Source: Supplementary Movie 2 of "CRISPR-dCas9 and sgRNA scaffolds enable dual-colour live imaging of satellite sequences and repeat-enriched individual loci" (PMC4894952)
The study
The authors build a two-colour system to label chosen DNA sequences in living mouse cells. A cleavage-deficient Cas9 (dCas9) and guide RNAs target the DNA; RNA loops in the guides (MS2 or PP7) are bound by coat proteins carrying EGFP or mCherry.

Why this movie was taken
To test the labelling in long-term live imaging with short exposures. Mouse 3T3 fibroblasts express dCas9, MCP-EGFP and PCP-mCherry and are transduced with two guides. Red: PCP-mCherry, directed to major satellite repeats (pericentromeric DNA) by sgMajSat-PP7. Green: MCP-EGFP, directed to minor satellite repeats by sgMinSat-MS2. There is no separate DNA or membrane marker. Single panel; each frame is a maximum projection of a z-stack (15 steps of 0.8 µm), taken every 12 min for about 10 h. The printed clock is in minutes (000' to 588'). An arrow added by the authors indicates the cell being followed. No scale bar is visible in the first and last frames; whether the magnification is constant is not stated.

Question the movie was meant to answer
Can the two labels be followed in the same cell over about 10 h, and how do their number, shape, brightness and arrangement behave over that time?

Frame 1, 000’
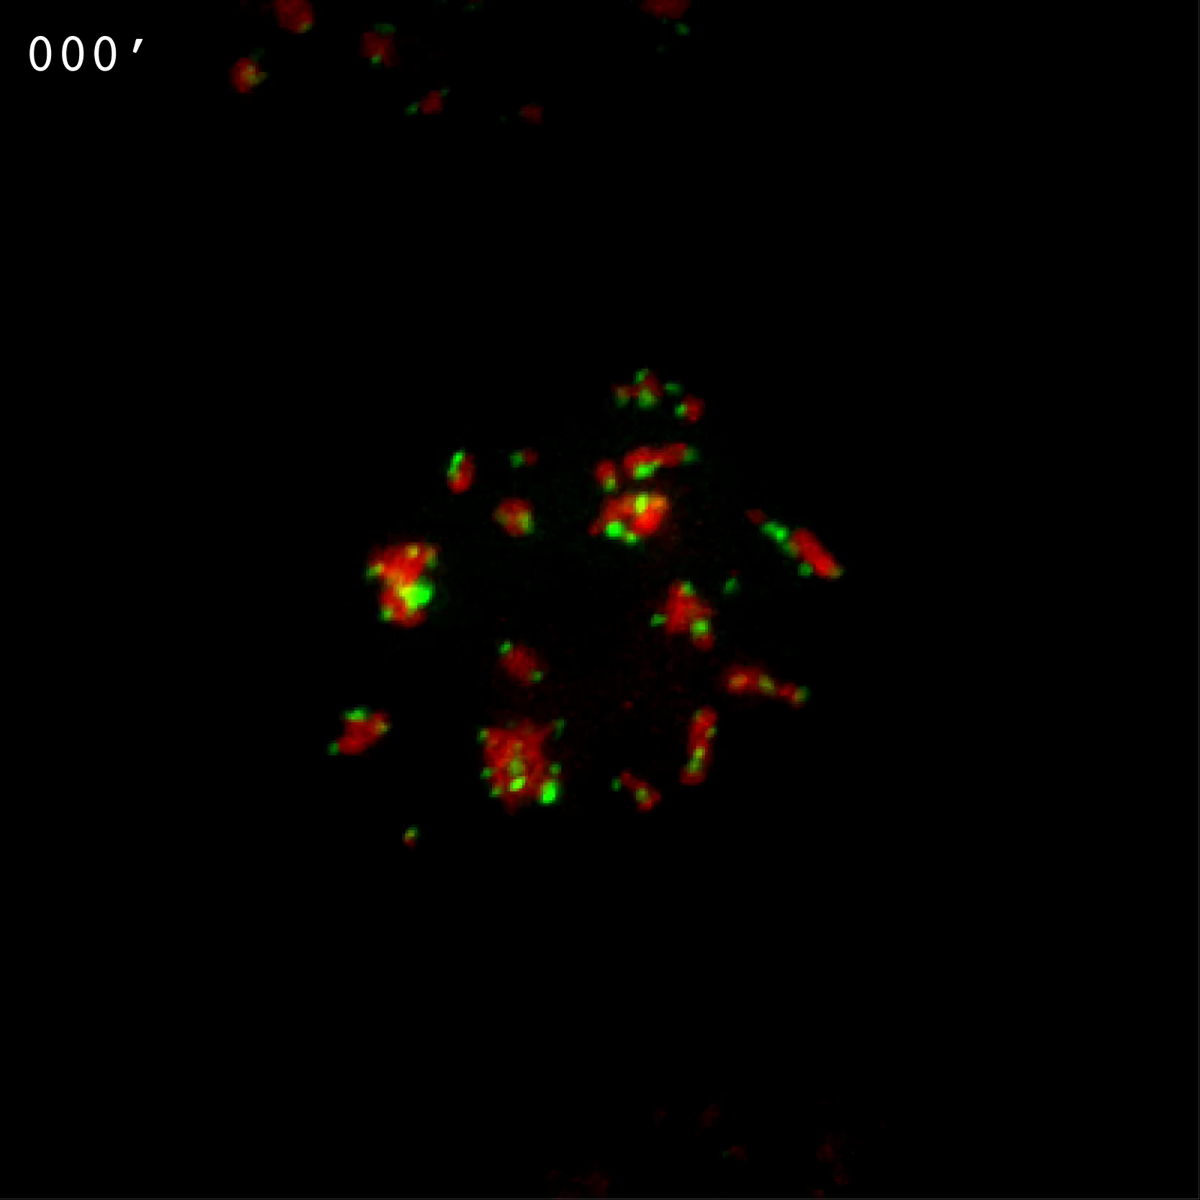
The cell being followed is a mouse 3T3 fibroblast whose centromeric DNA has been tagged in place. Mouse chromosomes carry their centromere close to one end. The minor satellite there is the short array on which the kinetochore is normally built, and beside it lie megabases of major satellite, packaged as pericentromeric heterochromatin. In interphase, the major satellite of several chromosomes usually coalesces into chromocentres, with the minor satellites sitting as separate spots at their surface. dCas9 binds without cutting, and each guide's RNA loops recruit their own coat protein, so PCP-mCherry reports major satellite and MCP-EGFP minor satellite.

This nucleus looks to be in interphase: roughly fifteen to twenty PCP-mCherry bodies are scattered through a rounded territory, with no aligned plate or separating sets. Most carry MCP-EGFP foci at their edges; some foci appear to lie within, as expected when a z-stack is projected. The largest bodies bear many foci, so each probably gathers several chromosomes, while small ones with one or two may hold a single chromosome or few. Elongated bodies near the rim may be flattened against the nuclear envelope, which is unmarked. Little diffuse signal surrounds them, suggesting most visible coat protein is at its targets.

The test is whether this arrangement persists, and whether the bound dCas9 lets the cell behave normally, over ten hours.

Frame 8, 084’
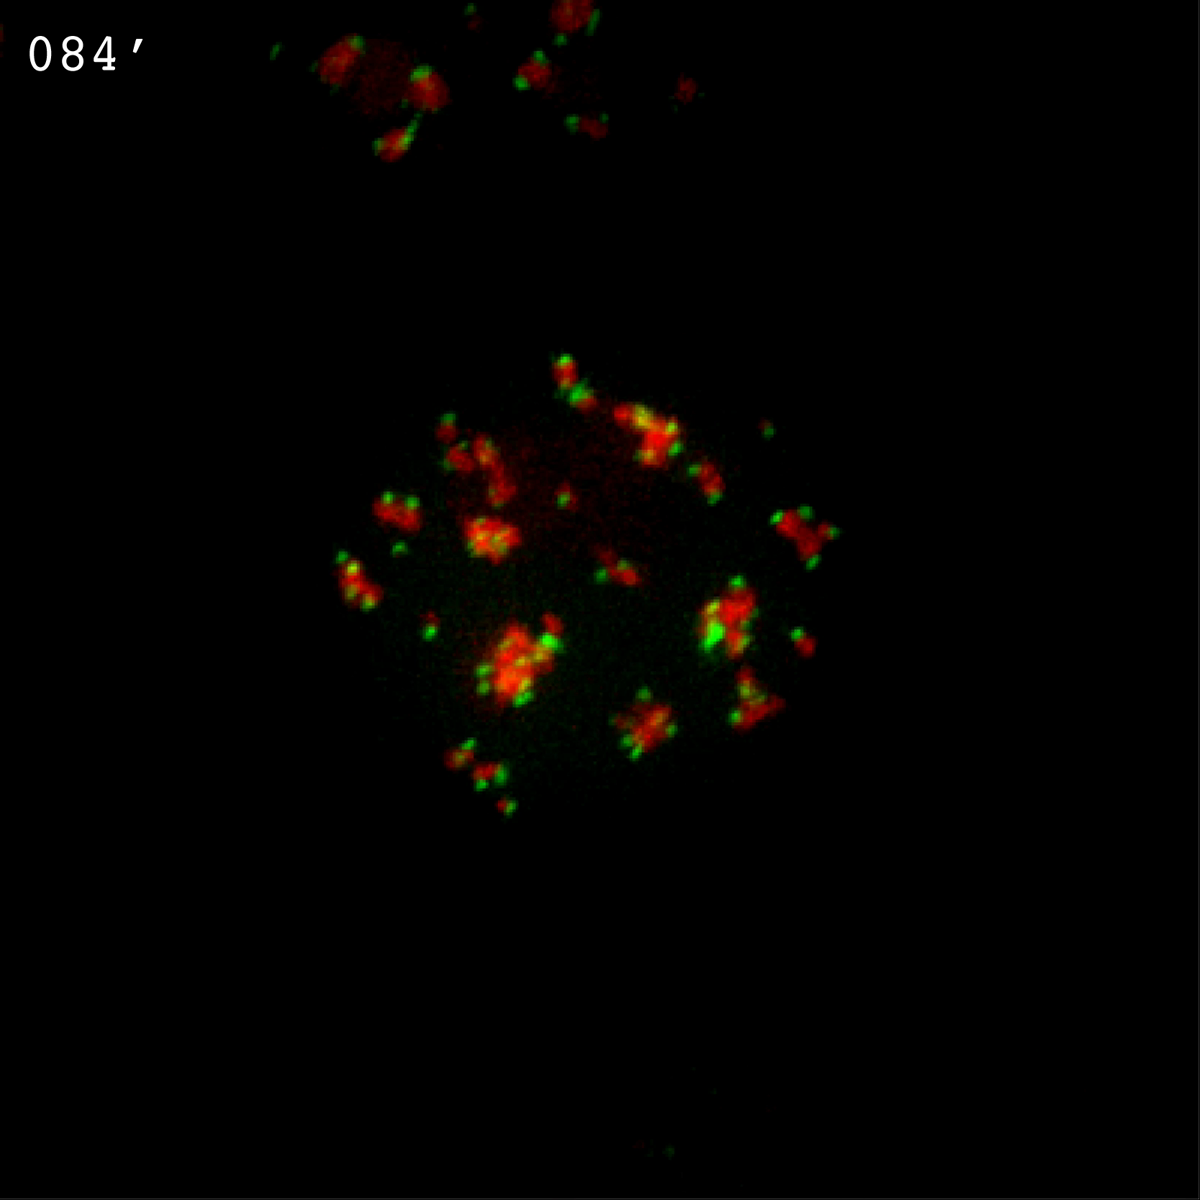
The fibroblast's nucleus is spinning as a unit. The PCP-mCherry bodies keep nearly the same mutual arrangement while the whole set turns counterclockwise in every 12-min step, by roughly 140°, 70°, 30°, 70°, 5°, 70° and 140°: about one and a half turns in 84 min. The sense assumes the smaller angle each time, but it never reverses. A neighbouring nucleus at the edge of the field does not turn with it from 036' to 084', so this belongs to the cell. In human cells, BICD2 brings dynein to nuclear pores in G2 (PMC2850381); such motors pulling on the envelope could supply the torque, but none is labelled here, and a rounded cell turning whole is not excluded.

Within that motion the centromeric organisation mostly holds, with minor satellite MCP-EGFP foci edging most bodies. One large chromocentre does come apart: the body carrying a very bright MCP-EGFP focus stretches into two joined lobes at 024'-036' and is two bodies from 048' on. Other outlines grow more lobed, and slightly more bodies are resolved by 084' (about 22, against 15-19 before), so clusters may be starting to loosen. Both labels persist without obvious loss.

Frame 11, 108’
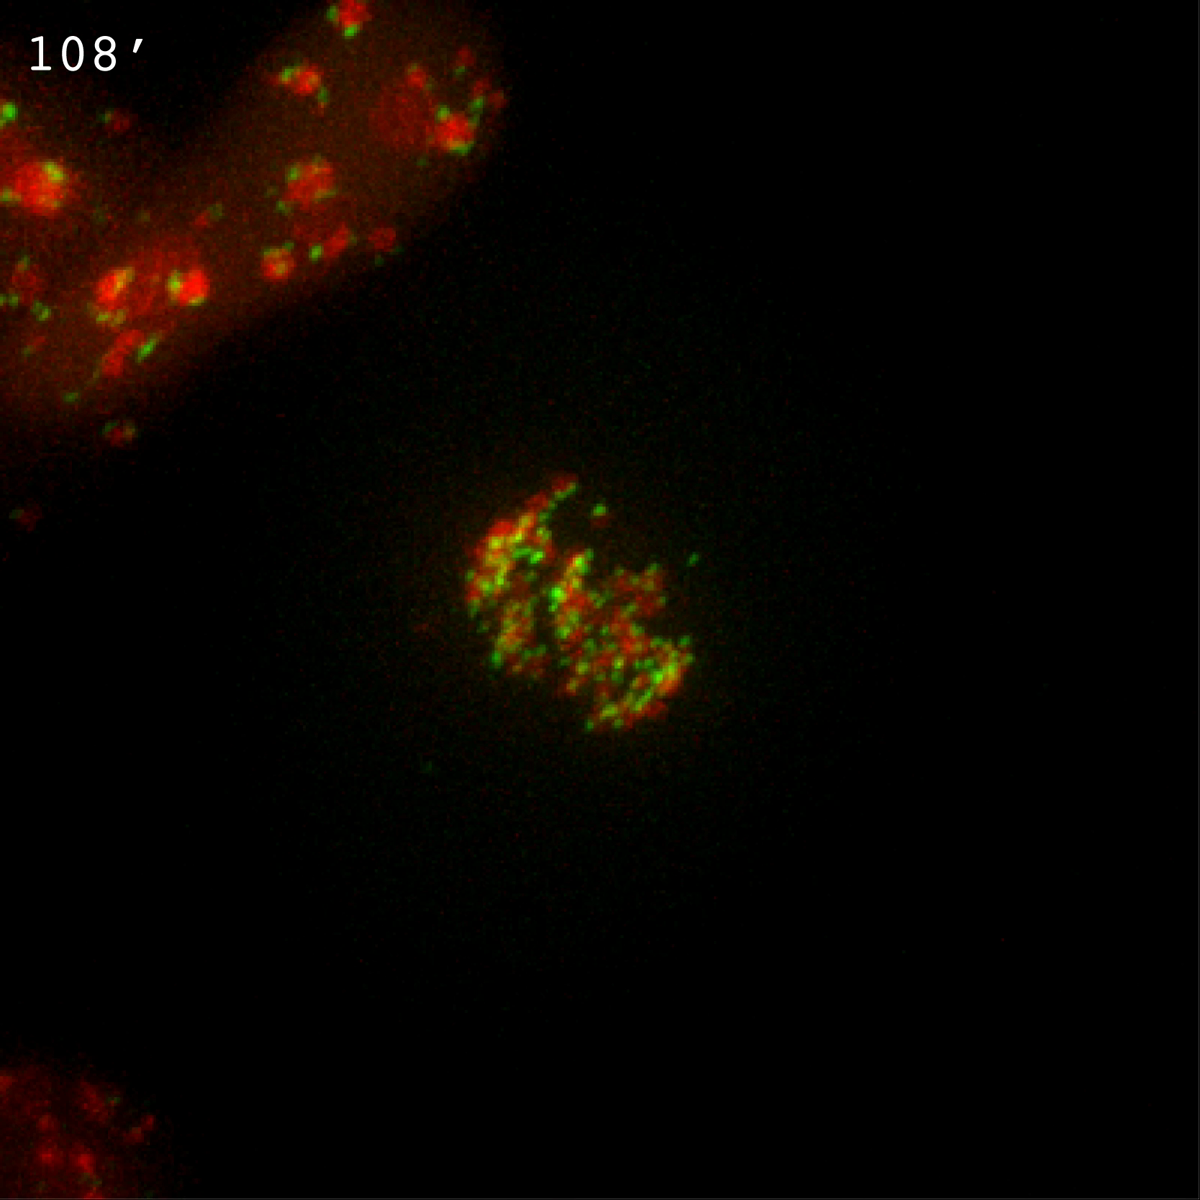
The fibroblast has entered mitosis. Its chromocentres first broke up into several dozen small PCP-mCherry bodies, many with one or two MCP-EGFP foci, as expected when condensing chromosomes pull their pericentromeres apart. The nucleus was still turning counterclockwise, by about 35°, as this began, and its large clusters kept their layout, so the dispersal started in a nucleus that still moved as a unit. Those clusters then mostly resolved as the rounded territory became irregular, suggesting prometaphase after envelope breakdown (the envelope is unmarked). The centromeres then drew together into a compact, elongated mass, probably through microtubule capture and motor-driven congression. Because 084' is printed twice, this took 24 to perhaps 36 min.

The mass is not one clean plate: it has roughly parallel bands at its two ends with signal between, and a few outlying foci. That could be late prometaphase, a tilted metaphase or the start of anaphase. Neighbouring nuclei keep their chromocentres, so the dispersal belongs to this cell's cycle, and both labels stay on condensed chromatin.

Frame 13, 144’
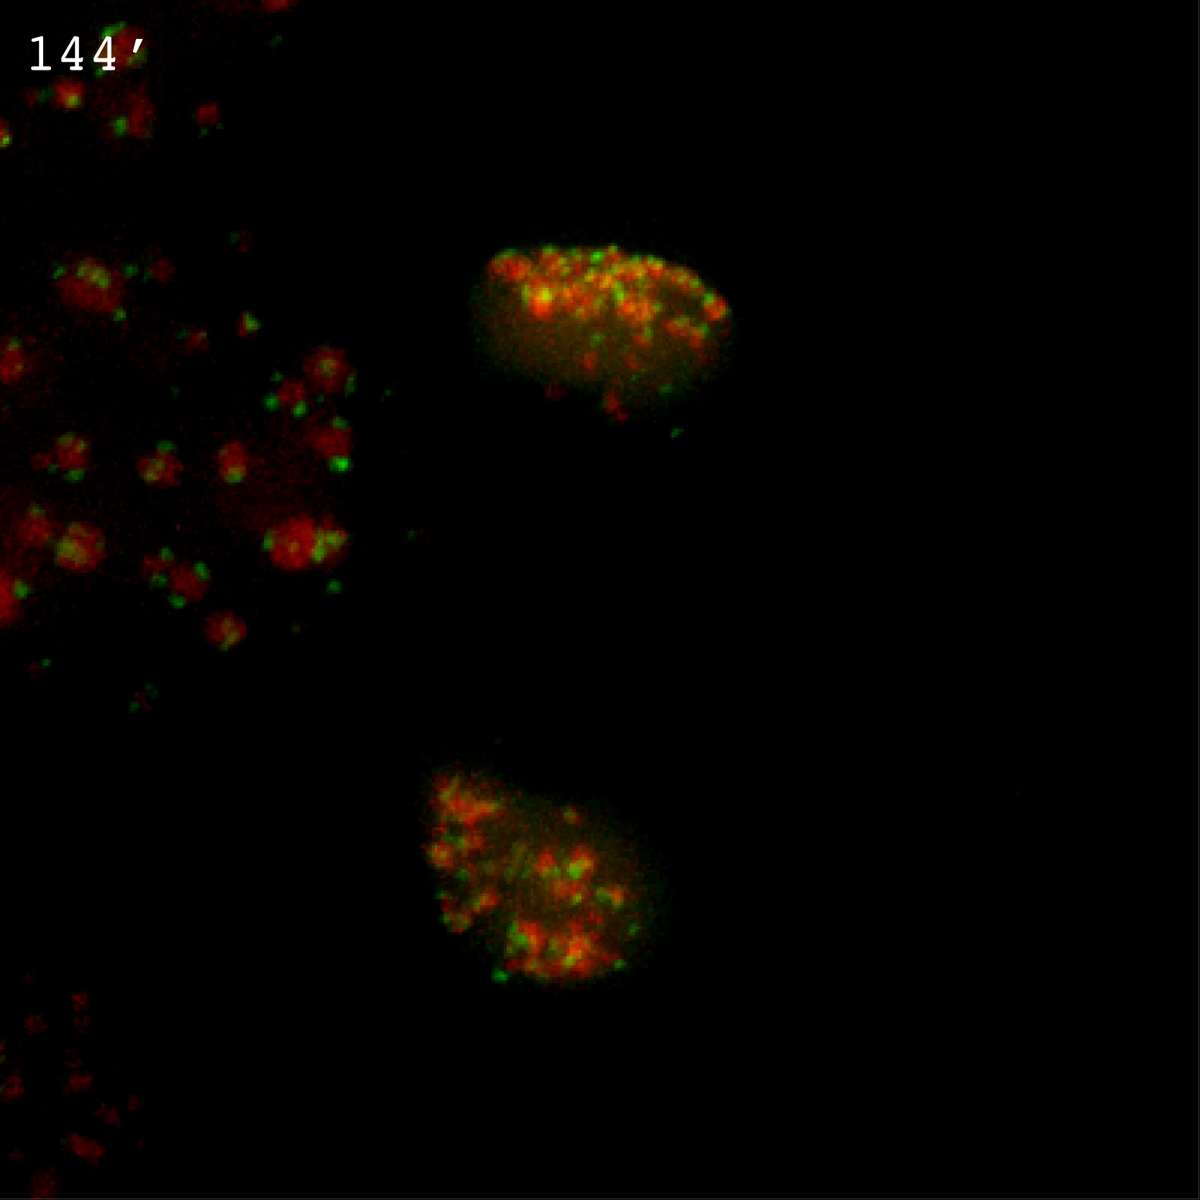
The fibroblast has segregated its chromosomes and is rebuilding two nuclei. By 120' it was in anaphase or telophase, with two well-separated centromere sets and a few foci between them, including a paired PCP-mCherry/MCP-EGFP spot that suggests lagging chromosomes. The upper set looked sparse then but is well populated now, so it was probably partly outside the z-stack rather than short of chromosomes.

By 144' diffuse coat protein fills each daughter territory, as expected if envelopes have re-formed and nuclear import has resumed. In the upper daughter, centromeres crowd the side facing away from its sister, a Rabl-like layout inherited from centromere-led anaphase; the lower one shows this less clearly. Larger PCP-mCherry bodies suggest chromocentres are starting to regroup. A few foci remain at the upper nucleus's inner edge, possibly former laggards.

The separation axis does not match the end bands at 108', so that mass was more likely tilted metaphase than anaphase, unless the spindle turned. Cytokinesis is unmarked. The bound dCas9 has not blocked segregation.

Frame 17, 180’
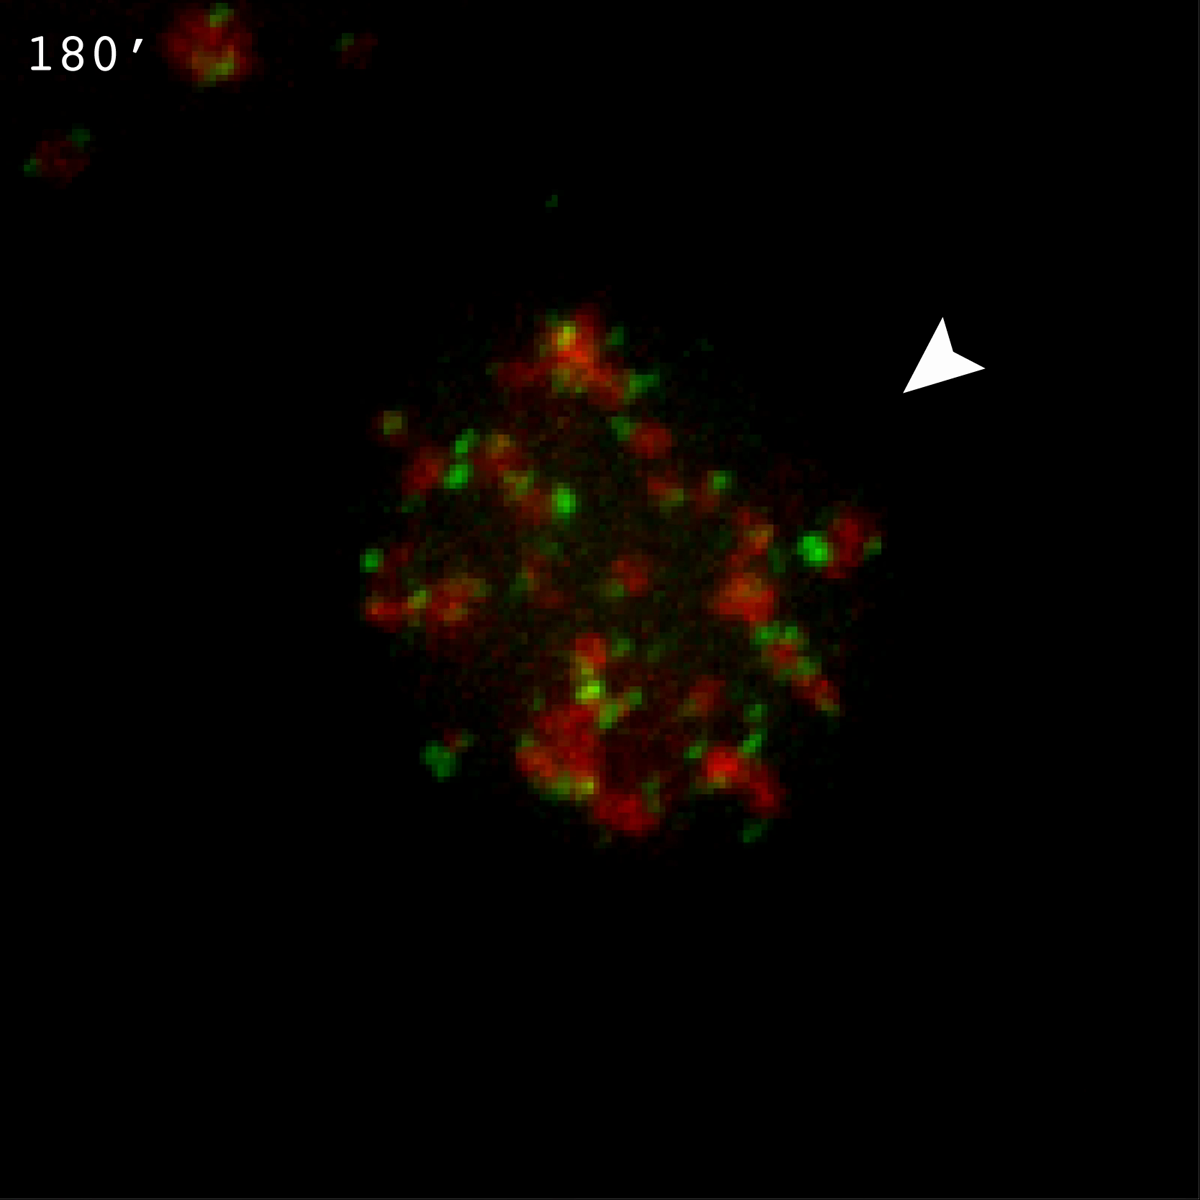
Both daughters are moving into early G1, loosening the polarised centromere layout left by anaphase. The lower daughter, now marked by the arrow, goes first: by 156' its centromeres are spread through and around a rounder territory, while the upper one still crowds them on its outer side and spreads them by 180'. The lower nucleus also turns clockwise by roughly 40-45° between the two images stamped 156', then hardly at all by 180', so rotation resumes soon after its envelope has probably re-formed. Chromatin decondensation and nuclear expansion probably drive the spreading, but the marked nucleus widens only slightly, since the apparent doubling at 180' is a magnification change at an unchanged clock.

Diffuse coat protein also falls, earlier in the lower daughter than in its sister, so a display change alone cannot explain it. Rebinding to guides, dilution or turnover could each contribute.

Chromocentre rebuilding is incomplete. The marked nucleus holds a few dozen irregular PCP-mCherry bodies, some joined in larger clusters near the rim, with MCP-EGFP foci beside them, whereas the neighbouring interphase nucleus has fewer, rounder chromocentres. The possible laggards at the upper nucleus are no longer distinguishable; their fate is unresolved.

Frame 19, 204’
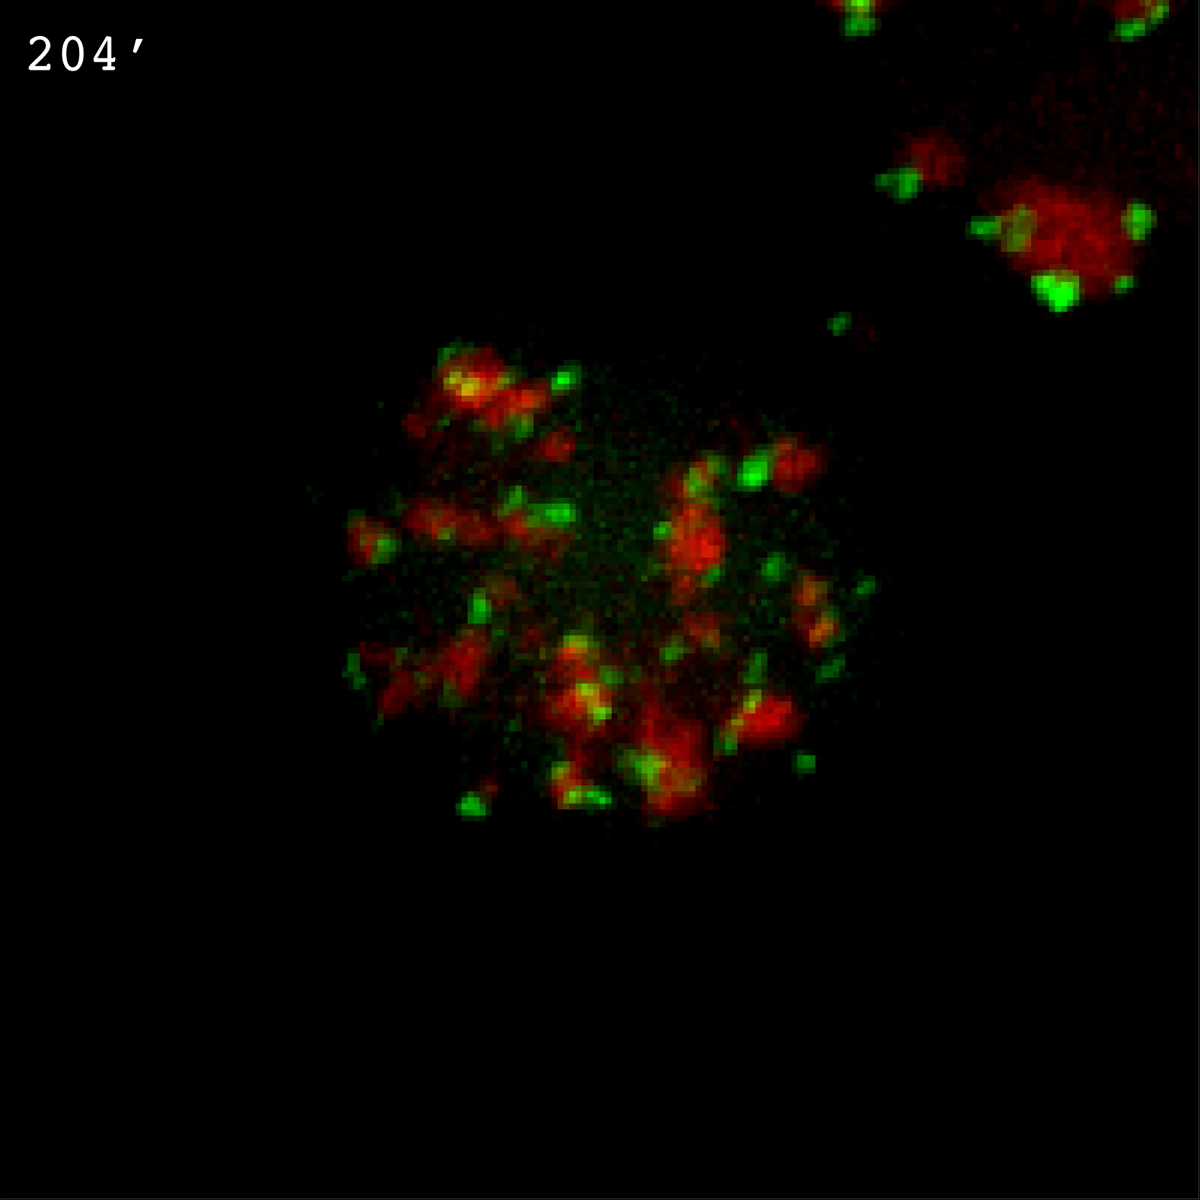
The marked daughter spends this interval turning more than remodelling. From 180' to 192' its centromeres hold nearly the same layout; then by 204' the top cluster moves left, the left bodies down, the lower ones right, and the conspicuous PCP-mCherry body paired with a bright MCP-EGFP focus up and inward. That shared sense of motion is a counterclockwise turn of roughly 15–20°, probably the cytoskeleton pulling on the re-formed envelope, as I suggested for the mother.

Some of the layout also changes beyond a rigid turn. The large lower PCP-mCherry cluster now looks like several lobes, and a few small central bodies can no longer be matched, leaving a body-poor zone. A tilt could expose gaps or stack bodies in projection, so I cannot call this splitting or fusion.

Chromocentres remain irregular, with no clear fall in number, unlike the large body with several rim MCP-EGFP foci in an adjacent nucleus. Regrouping is therefore slow in early G1, and both labels stay bound.

